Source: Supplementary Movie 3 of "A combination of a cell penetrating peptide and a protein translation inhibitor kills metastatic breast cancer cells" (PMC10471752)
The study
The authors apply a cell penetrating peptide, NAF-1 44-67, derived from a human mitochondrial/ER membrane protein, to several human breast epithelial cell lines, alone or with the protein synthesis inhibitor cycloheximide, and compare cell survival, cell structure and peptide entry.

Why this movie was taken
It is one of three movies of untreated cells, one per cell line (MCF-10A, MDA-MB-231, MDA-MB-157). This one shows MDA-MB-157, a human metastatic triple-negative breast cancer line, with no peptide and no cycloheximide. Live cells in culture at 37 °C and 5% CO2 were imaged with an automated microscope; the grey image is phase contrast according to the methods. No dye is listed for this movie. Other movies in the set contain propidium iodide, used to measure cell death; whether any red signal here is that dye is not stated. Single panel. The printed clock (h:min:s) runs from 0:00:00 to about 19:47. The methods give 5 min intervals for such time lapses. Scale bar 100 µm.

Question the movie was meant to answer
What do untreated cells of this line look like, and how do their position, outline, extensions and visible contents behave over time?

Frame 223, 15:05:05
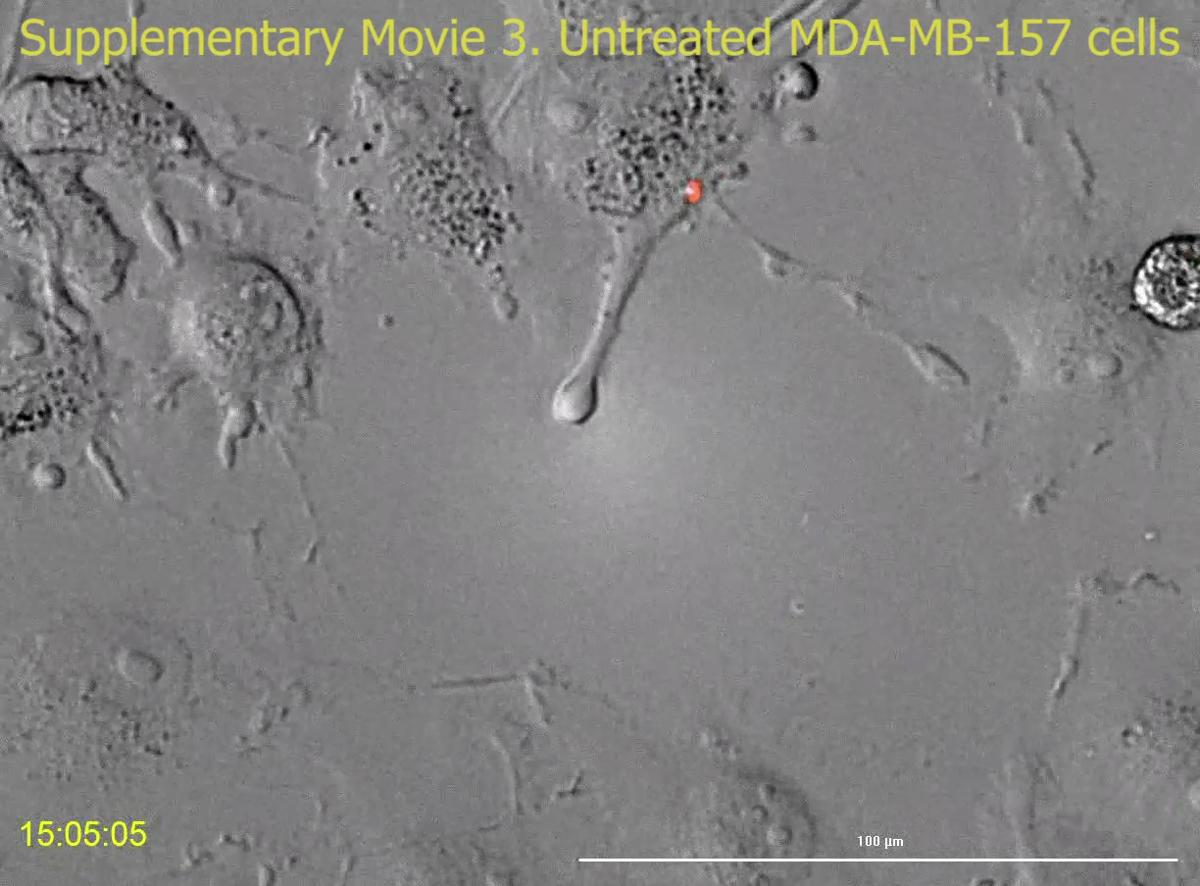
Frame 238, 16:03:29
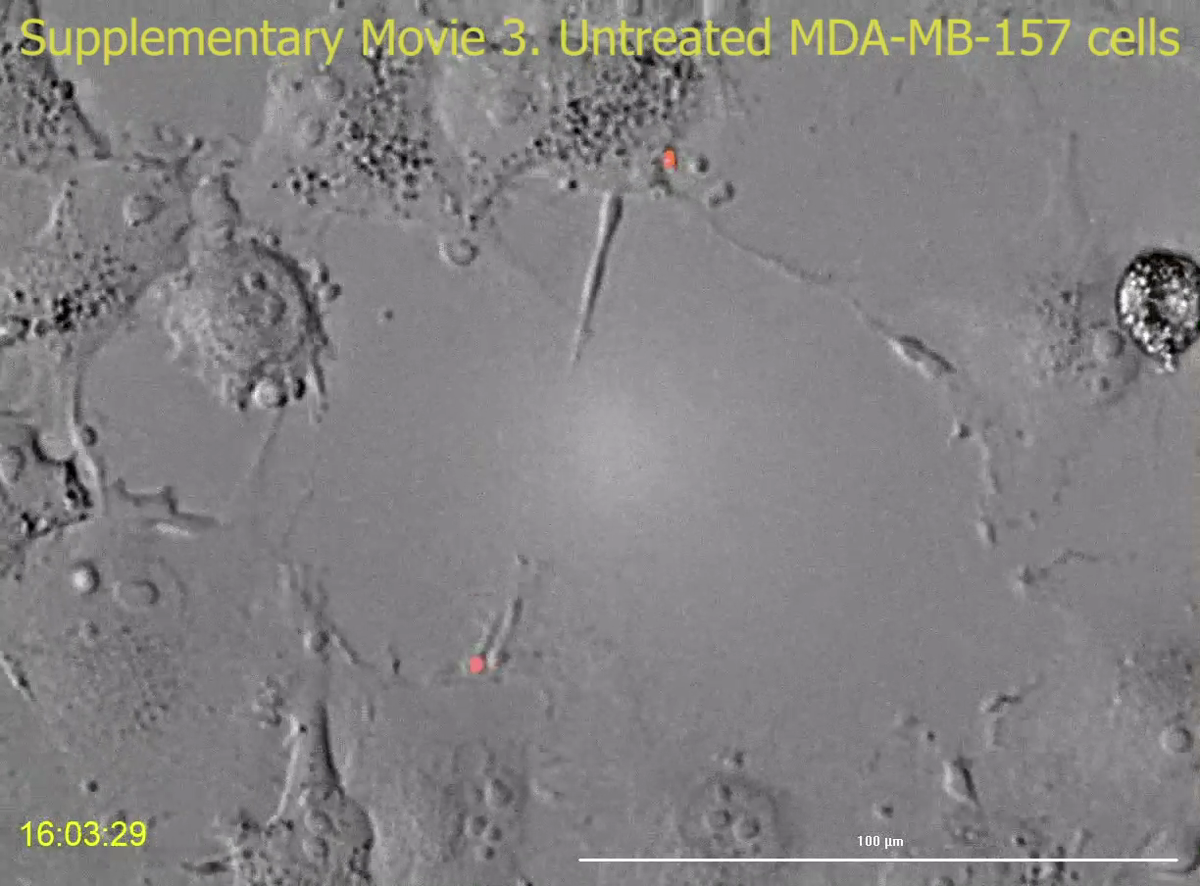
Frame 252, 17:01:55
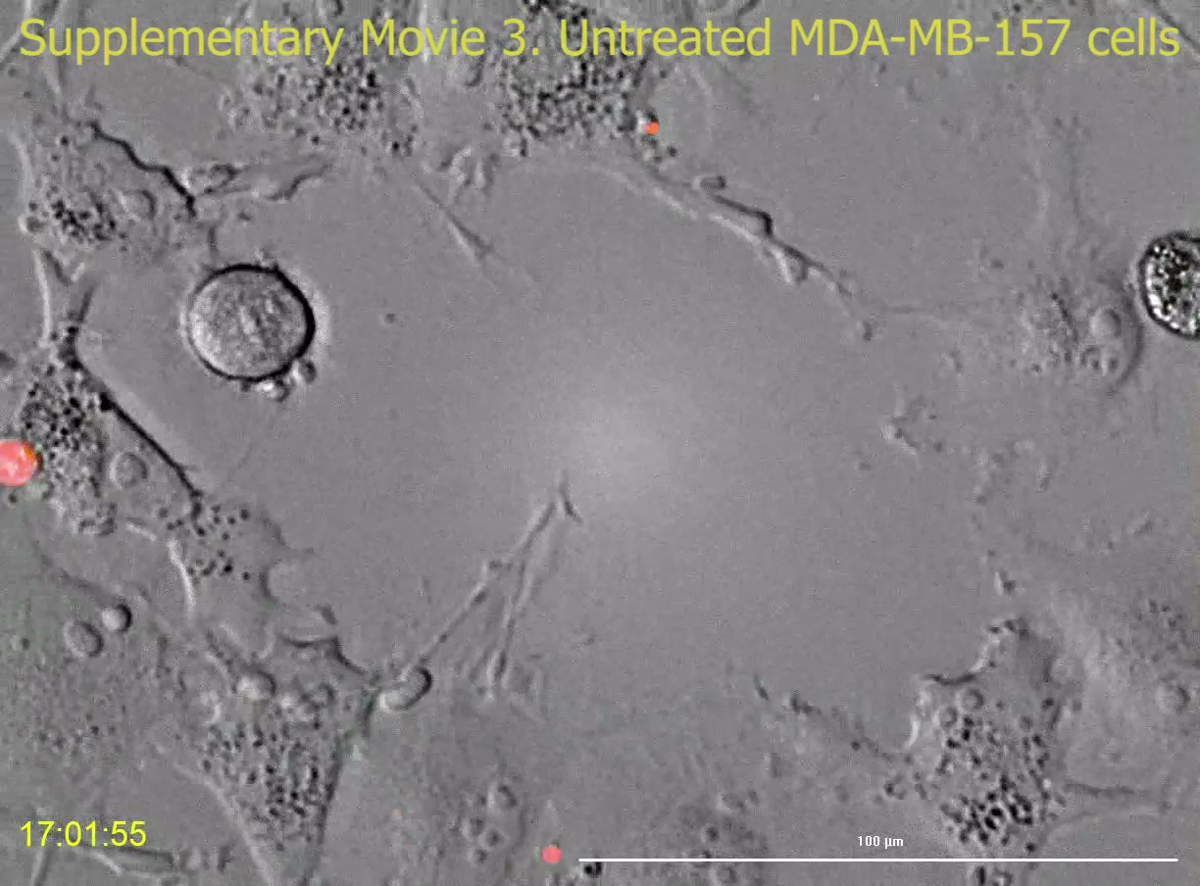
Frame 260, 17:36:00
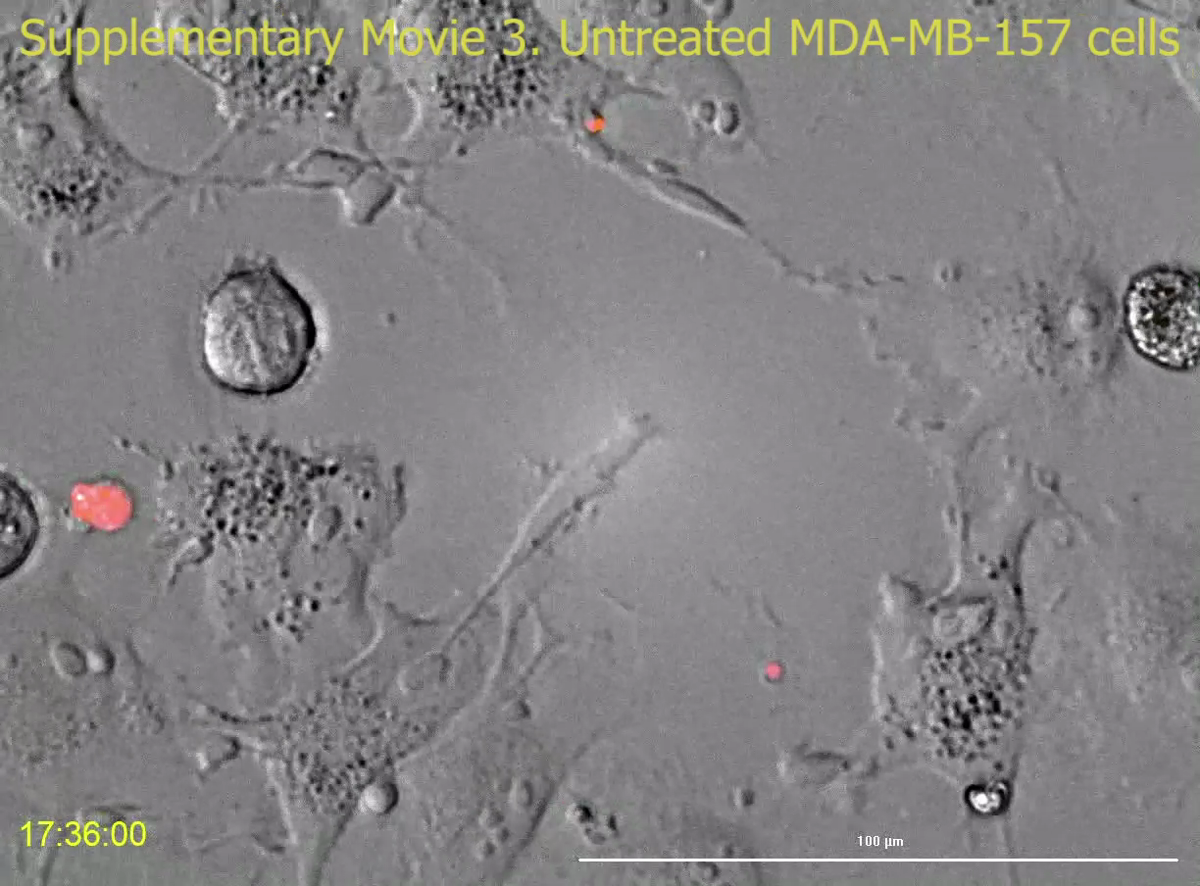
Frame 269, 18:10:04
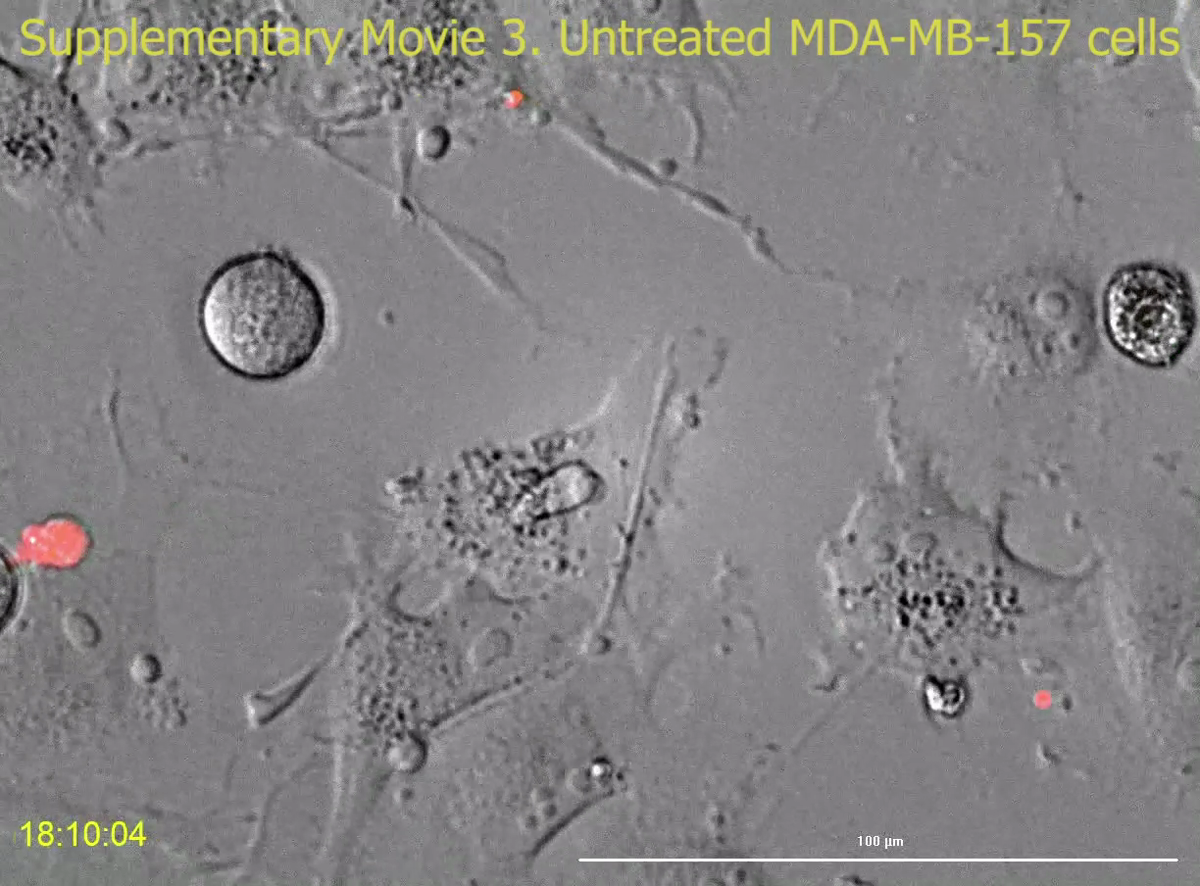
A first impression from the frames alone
All three dividing cells compact long before the furrow. Seen: the third cell begins losing its lower process around 14:06–14:40, is compact with a ragged margin by 15:05, smooth and round by 16:32, and furrows at 18:49. From the notes, the first cell contracts by 1:32 and furrows at 5:07 after partly flattening once; the second compacts after 6:24 and furrows at 9:24. Established: adhesion loss and rounding usually accompany mitotic entry. Inference: a slow compaction phase of roughly 3–4 h could precede mitosis in this line and might predict which cell will divide. With three cells, ordinary contraction cycles preceding division by chance cannot be excluded.

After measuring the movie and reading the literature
Dividing cancer cells share no fixed shrinking phase
In one of three dividing breast cancer cells the edges drew in for about two hours before it rounded up and then stayed round for about two and a half hours before splitting, but another rounded, flattened again and split within an hour of its last rounding, so the movie does not show a shared three-to-four-hour warning phase.

Said first: the test this claim needs, spread area traced back from many untreated MDA-MB-157 divisions and compared with non-dividing cells, cannot be run here. There are three divisions, one fully measurable, and one comparator cell. What can be checked goes against a shared slow phase.

Cell 3 is the only dividing cell fully in view. Hand-drawn outlines (error about 20%) lie between 780 and 920 um2 until 14:16, at 563-615 from 14:30 to 15:09, dip to 440 and return to 578 near 16:00, then fall to about 345 by 16:22. Nucleoli are visible to about 16:00 and not from about 16:15. A plate-like line appears at 16:42-17:36 and the furrow at 18:49. The reader's long compaction therefore joins two things: about two hours of partial retraction with nucleoli present, and about two and a half hours from nucleolar loss to furrow. The final rounding is fast.

Cell 1 contradicts a progressive phase. It contracts, flattens, rounds within 15 minutes by 3:34, partly flattens again, then rounds for good by 4:22 and furrows at 5:06. Whether it was in interphase during the first rounding is inferred, because nucleoli are unclear then. Cell 2 is mostly outside the frame; it is round for about two hours before its furrow at 9:24. So the pattern is measured in one of three, contradicted in one and unmeasurable in one.

Prediction is not supported either. One neighbour stays compact and ragged from 3:53 to 11:45 without dividing while in view. Its granule hull, 645-1025 um2, is larger than cell 3's plateau and a different measure, so this is a likeness of form only.

In the other movies, two MDA-MB-231 divisions furrow about 30-35 and 55 minutes after rounding, and one cycloheximide-treated MDA-MB-157 cell rounds within about an hour without dividing by the end. These are another line or a drug condition, so they are weak controls.

The source paper uses the untreated movies for vesicles and protrusions; Figs 3 and 7 plot only these and velocity. Loss of adhesion area in G2, hours before mitosis, is published by Jones et al., and rapid final rounding by Matthews et al.. What remains new is only the cell line and the differences among three cells.

Cell 3 probably shows known pre-mitotic withdrawal and a longish mitosis. G2 stage, adhesion loss and cause are untested. The shared 3-4 hour phase is not supported.

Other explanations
1. Ordinary contraction or migration cycle that happened to precede division. For: cell 1 rounds and reflattens; 1 of 1 followed neighbour stays compact and ragged for about 8 h without dividing while in view. Against: cell 3 leads into rounding without full respreading. About 30% as the main cause in cell 3.
2. Long mitosis counted as compaction. For: about 2.5 h (cell 3) and about 2 h (cell 2). Against: cell 1 about 45-60 min. About 75% as a contributor to the stated 3-4 h. Why mitosis is long is untested.
3. Crowding or contact: neighbours press cell 3 until about 14:16 and cell 1 touches a round cell. About 25% as a contributor.
4. Phototoxicity or imaging stress: about 15%; no light-dose comparison, not testable.
5. Drift, focus or duplicate frames: under 5% for cell 3; they limit cell 2.

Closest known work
Nearest: PMC6122981 (opened in passages), Jones et al. 2018: adhesion complex area falls in G2 and disassembly occurs several hours before mitosis, HeLa and U2OS, with live paxillin in HeLa-type reporter cells. Same: withdrawal before mitosis. Differs: they measure adhesions with stage markers; here only the outline of 1 MDA-MB-157 cell. Left as new: only the cell line and the variation among 3 cells.
PMC3763371 (opened in passages), Matthews et al. 2012: HeLa rounding takes 13.6 +/- 1.8 min, starting about 6 min before nuclear envelope breakdown. Same: fast final rounding. Differs: no hours-long phase.
PMC9406542 (abstract only): review of adhesion and G2-M.
PMC10104879 (abstract only): adhesion is reduced, then cells round, at mitotic entry.
PMC10165398 (abstract only): interphase cells can round after partial adhesion loss, a possible account of cell 1's reversible rounding.

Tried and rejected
Tests the claim needs and could not have: area traced back from many furrows in untreated MDA-MB-157 (only 3, of which 1 measurable); a set of non-dividing cells measured the same way (1 cell, granule hull only); cell-cycle and adhesion markers; light-dose comparison. Against my own reading: the area rebound in cell 3, outline error close to the size of the first drop, the comparator's larger hull, nucleoli not clearly visible in cell 1 while it was rounded at 3:34-3:43. Automatic segmentation was not attempted because thin lamellae touch neighbours. The blur test flagged only frames 109-110 and missed other blurred frames seen by eye. A search for MDA-MB-157 mitotic timing found none.

